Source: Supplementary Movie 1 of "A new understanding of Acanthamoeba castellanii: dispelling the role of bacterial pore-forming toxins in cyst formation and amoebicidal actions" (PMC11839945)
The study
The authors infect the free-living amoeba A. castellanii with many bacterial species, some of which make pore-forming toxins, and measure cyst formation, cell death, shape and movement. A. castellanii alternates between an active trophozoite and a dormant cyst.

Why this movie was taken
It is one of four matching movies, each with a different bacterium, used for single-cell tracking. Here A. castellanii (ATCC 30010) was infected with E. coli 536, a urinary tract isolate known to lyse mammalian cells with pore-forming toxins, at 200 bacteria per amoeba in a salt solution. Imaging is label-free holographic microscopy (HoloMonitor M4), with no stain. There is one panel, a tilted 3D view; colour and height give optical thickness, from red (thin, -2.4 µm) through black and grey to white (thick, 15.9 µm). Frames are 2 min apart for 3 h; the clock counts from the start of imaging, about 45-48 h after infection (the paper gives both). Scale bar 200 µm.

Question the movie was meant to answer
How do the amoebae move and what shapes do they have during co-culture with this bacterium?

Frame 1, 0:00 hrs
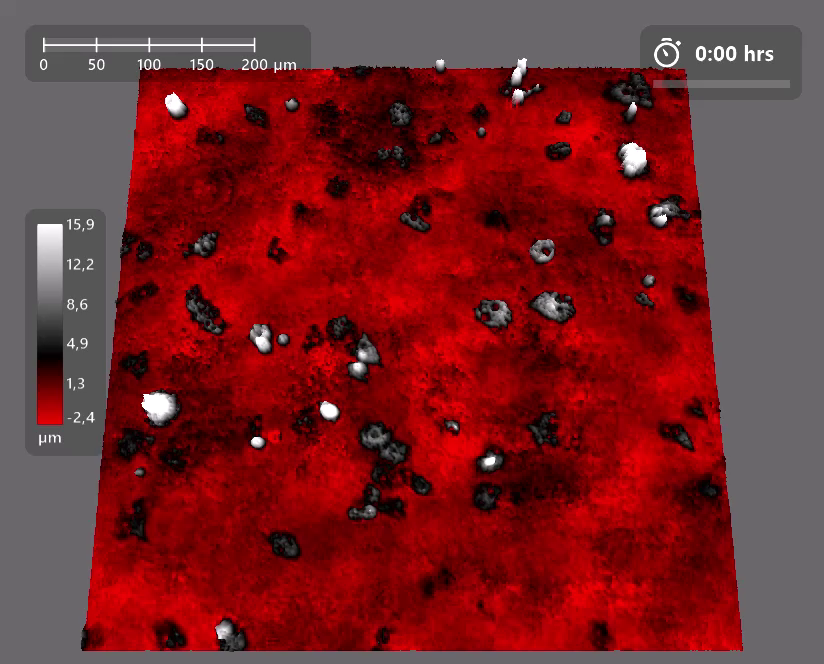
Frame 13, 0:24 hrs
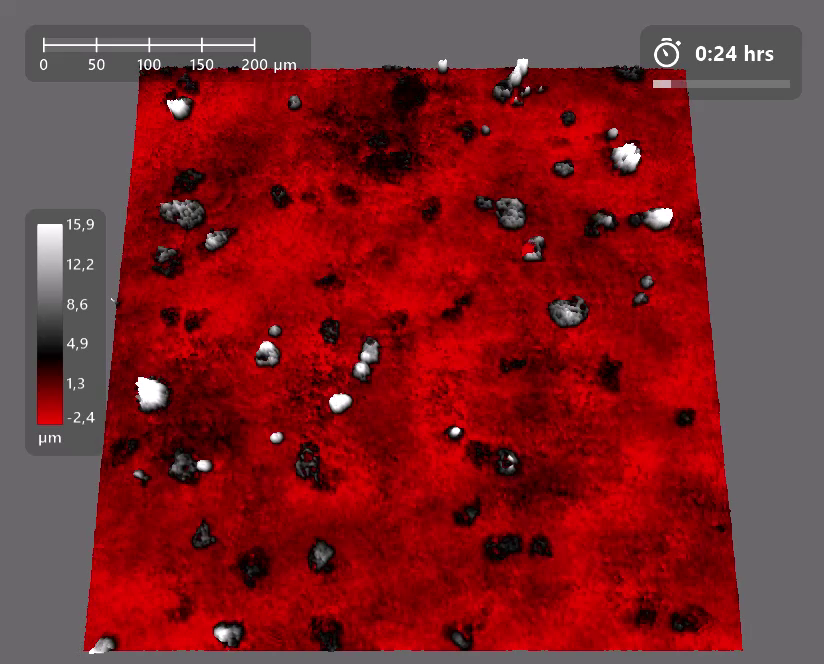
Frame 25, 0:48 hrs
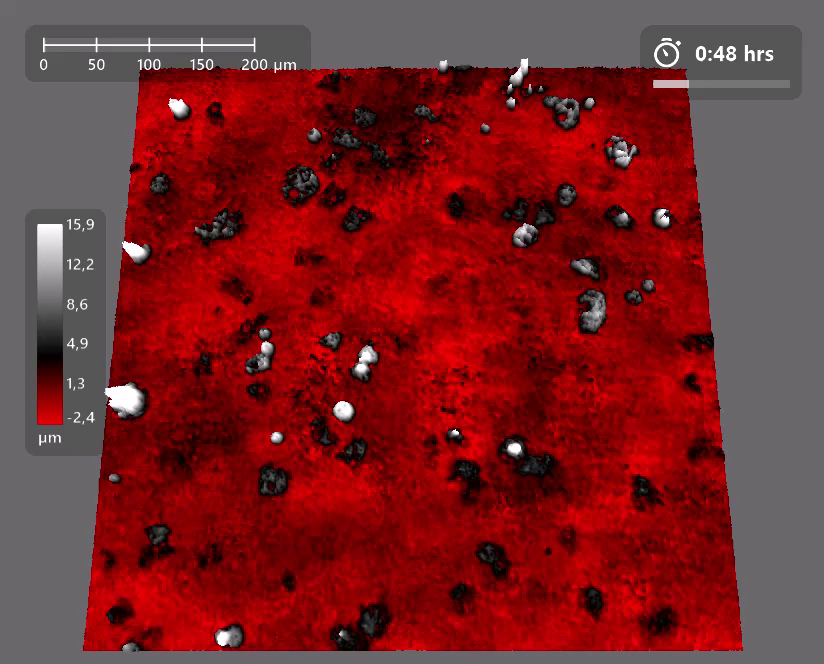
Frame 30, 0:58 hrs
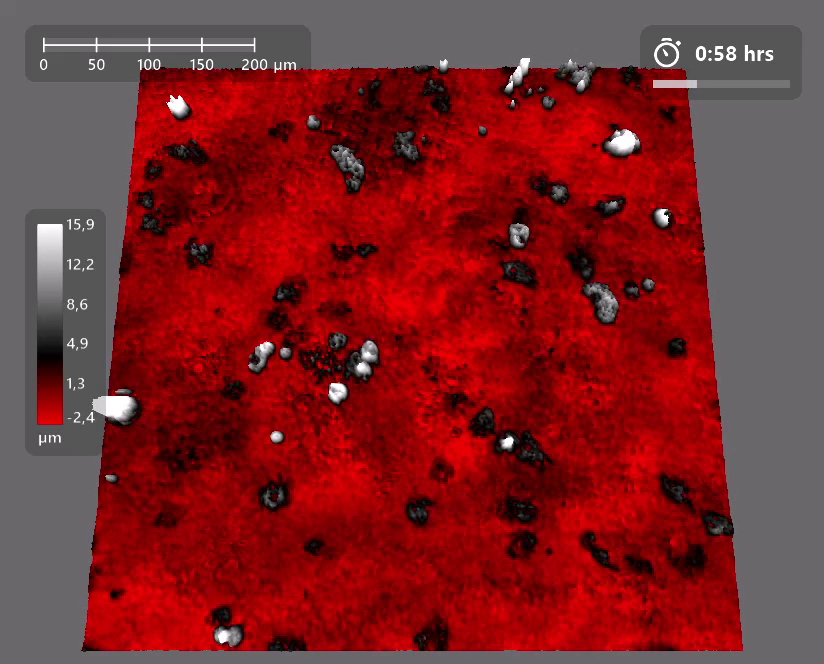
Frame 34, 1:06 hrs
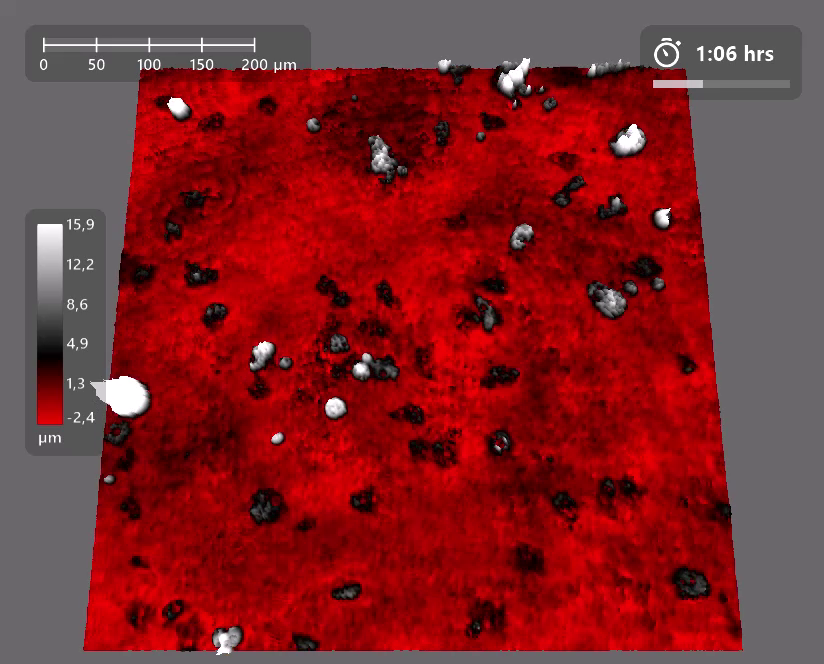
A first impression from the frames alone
Crawlers repeatedly round up over small anchored bodies, stay for minutes, then spread and leave. Seen: at more than one anchored body a flat amoeba arrives or is already attached, contracts into a thick profile over or against it, then respreads and departs, leaving the body in place. Inference: this could be failed engulfment of a cyst or dead cell, grazing of bacteria stuck to it, or resting on an adhesive object. It also inflates counts of cyst-like cells in still images, because a crawler over a small body reads as one thick body.

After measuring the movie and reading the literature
Amoebae linger at compact bodies, then leave
Crawling amoebae linger at small compact bodies more than at nearby empty spots, and at two sites in the main movie one bunched up into a thick lump, flattened again and left the body behind, but bunching up is not more common beside bodies than elsewhere.

What came out against the finding comes first: amoebae are not thicker beside compact bodies than elsewhere. With pooled local controls, the thick share of cell pixels was higher beside 24 of 43 bodies in four movies, which is chance, and beside 1 of 4 in this movie. An earlier comparison that seemed to show 41 of 43 relied on sparse medians and is withdrawn.

The individual events are real. At the central pair, an amoeba already attached in the first frame draws in: the shared footprint falls from 673 to 508 µm2, thick area rises from 74 to nearly 200 µm2, and integrated thickness is roughly level, as in contraction. It respreads and leaves by frame 36. At the left body a visitor arrives at frames 72-73, is thick to frame 79, respreads, and is gone by frame 87. These are 2 of 4 listed sites where the whole sequence was followed. A third has thick visits; the fourth has only brief passes.

Lingering is better supported than rounding. Visits of ten minutes or more within about 16 µm number 43 against 14.9 expected, at 43 bodies in four movies; in this movie 7 against 2.3. The excess fades when more rim is excluded, to 32 against 14.3 and then 17 against 12.7, and with B. thuringiensis it vanishes. It is therefore a contact-range effect, partly open to rim, jitter and parked cells. Visits are also uneven: 23 bodies had more than their controls and 19 fewer. Bodies share fields, so they are not independent.

"Anchored" is also too strong. One body moved about 21 and then 73 µm with crawlers; another probably moved about 60 µm, with a gap of two frames.

Reversible contact with objects in the path is the simplest account. Adhesion, abandoned engulfment, grazing, and the identity of the bodies are untested; they need stains, z-stacks and beads, and no uninfected movie is supplied.

The paper uses these movies for distance and tracks, and its Figs. 1, 2 and 4 and Supplementary Figs. 1-2 do not plot contacts. Its cyst counts rest on calcofluor, so overlap would not inflate them; an effect on holographic area and thickness is possible but untested. The nearest opened paper shows Acanthamoeba mechanically handling and engulfing rounded mammalian cells (PMC12298998). What is left as new is modest: a count of lingering at unidentified bodies, and two moved bodies.

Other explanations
1. Rounding and resting unrelated to the body, about 15%. For: thick share not raised near bodies (24 of 43); 20 transient thick tracks more than 20 µm away versus 5 near in the main movie. Against: visits exceed local controls. Per cell area and time the near rate is higher (5 per 1698 versus 20 per 25096 µm2 h), but inflated by the bodies' own broken tracks.
2. Abandoned engulfment, about 10%. For: visitor covers or abuts the body, which remains. Against: no cup resolvable; the pair is steady in size after visits.
3. Grazing on bacteria stuck to the body, about 10%. Bacteria are not resolved; untestable here.
4. Rim, jitter or parked neighbours producing the apparent lingering, about 5% as the whole account. For: excess fades with wider exclusion. Against: visits seen directly at 3 of 4 main bodies.
5. Optical summation of body plus flat cell: adds brightness, but the pair's footprint shrinks at level integrated thickness, so not the whole account there; not excluded at the left body.
6. Phase-unwrapping error: explains single-frame flips only.

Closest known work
Nearest opened: PMC12298998 (passages): live imaging of Acanthamoeba T5 on Vero cells, where mechanical action during adhesion was the most frequent event, with pinch-off and engulfment of rounded cells. Same: amoebae mechanically handling other cells. Different: mammalian targets, uptake.
PMC9806144 (passages): Acanthamoeba including ATCC 30010 aggregate and encyst on contact lenses. Different: lasting aggregates rather than visits of minutes.
PMC12626805 (passages): motility of eight genotypes with and without E. coli; no dwell on cysts in the passages returned.
PMC6149796 (search opening only): contact and engulfment of rounded cells.
Left as new: a count of lingering at unidentified compact bodies in A. castellanii co-cultures, and two cases of a body shifting with crawlers. Seven searches returned no report of this; they cover open titles and abstracts only.

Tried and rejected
A check gave thick share above control at 41 of 43 bodies; rejected because it compared with the median of sparse, mostly empty controls. Pooled controls removed it (24 of 43). A check longest visits: 28 of 43 longer, 7 shorter; same median weakness. Thick-track counts mix in the bodies' own broken tracks and large loose bodies. Visit lists in a check are full of unwrapping flicker and not used as dwell times. The stop-go tracker missed both tows seen by eye and jumps between neighbours, so towing frequency is unknown. Pixel run lengths near bodies: main 6.2 versus 3.8-4.9 min far, but B. thuringiensis 3.6 near versus 3.6-4.2 far. Repeated or spliced frames: no sign in frame differences.

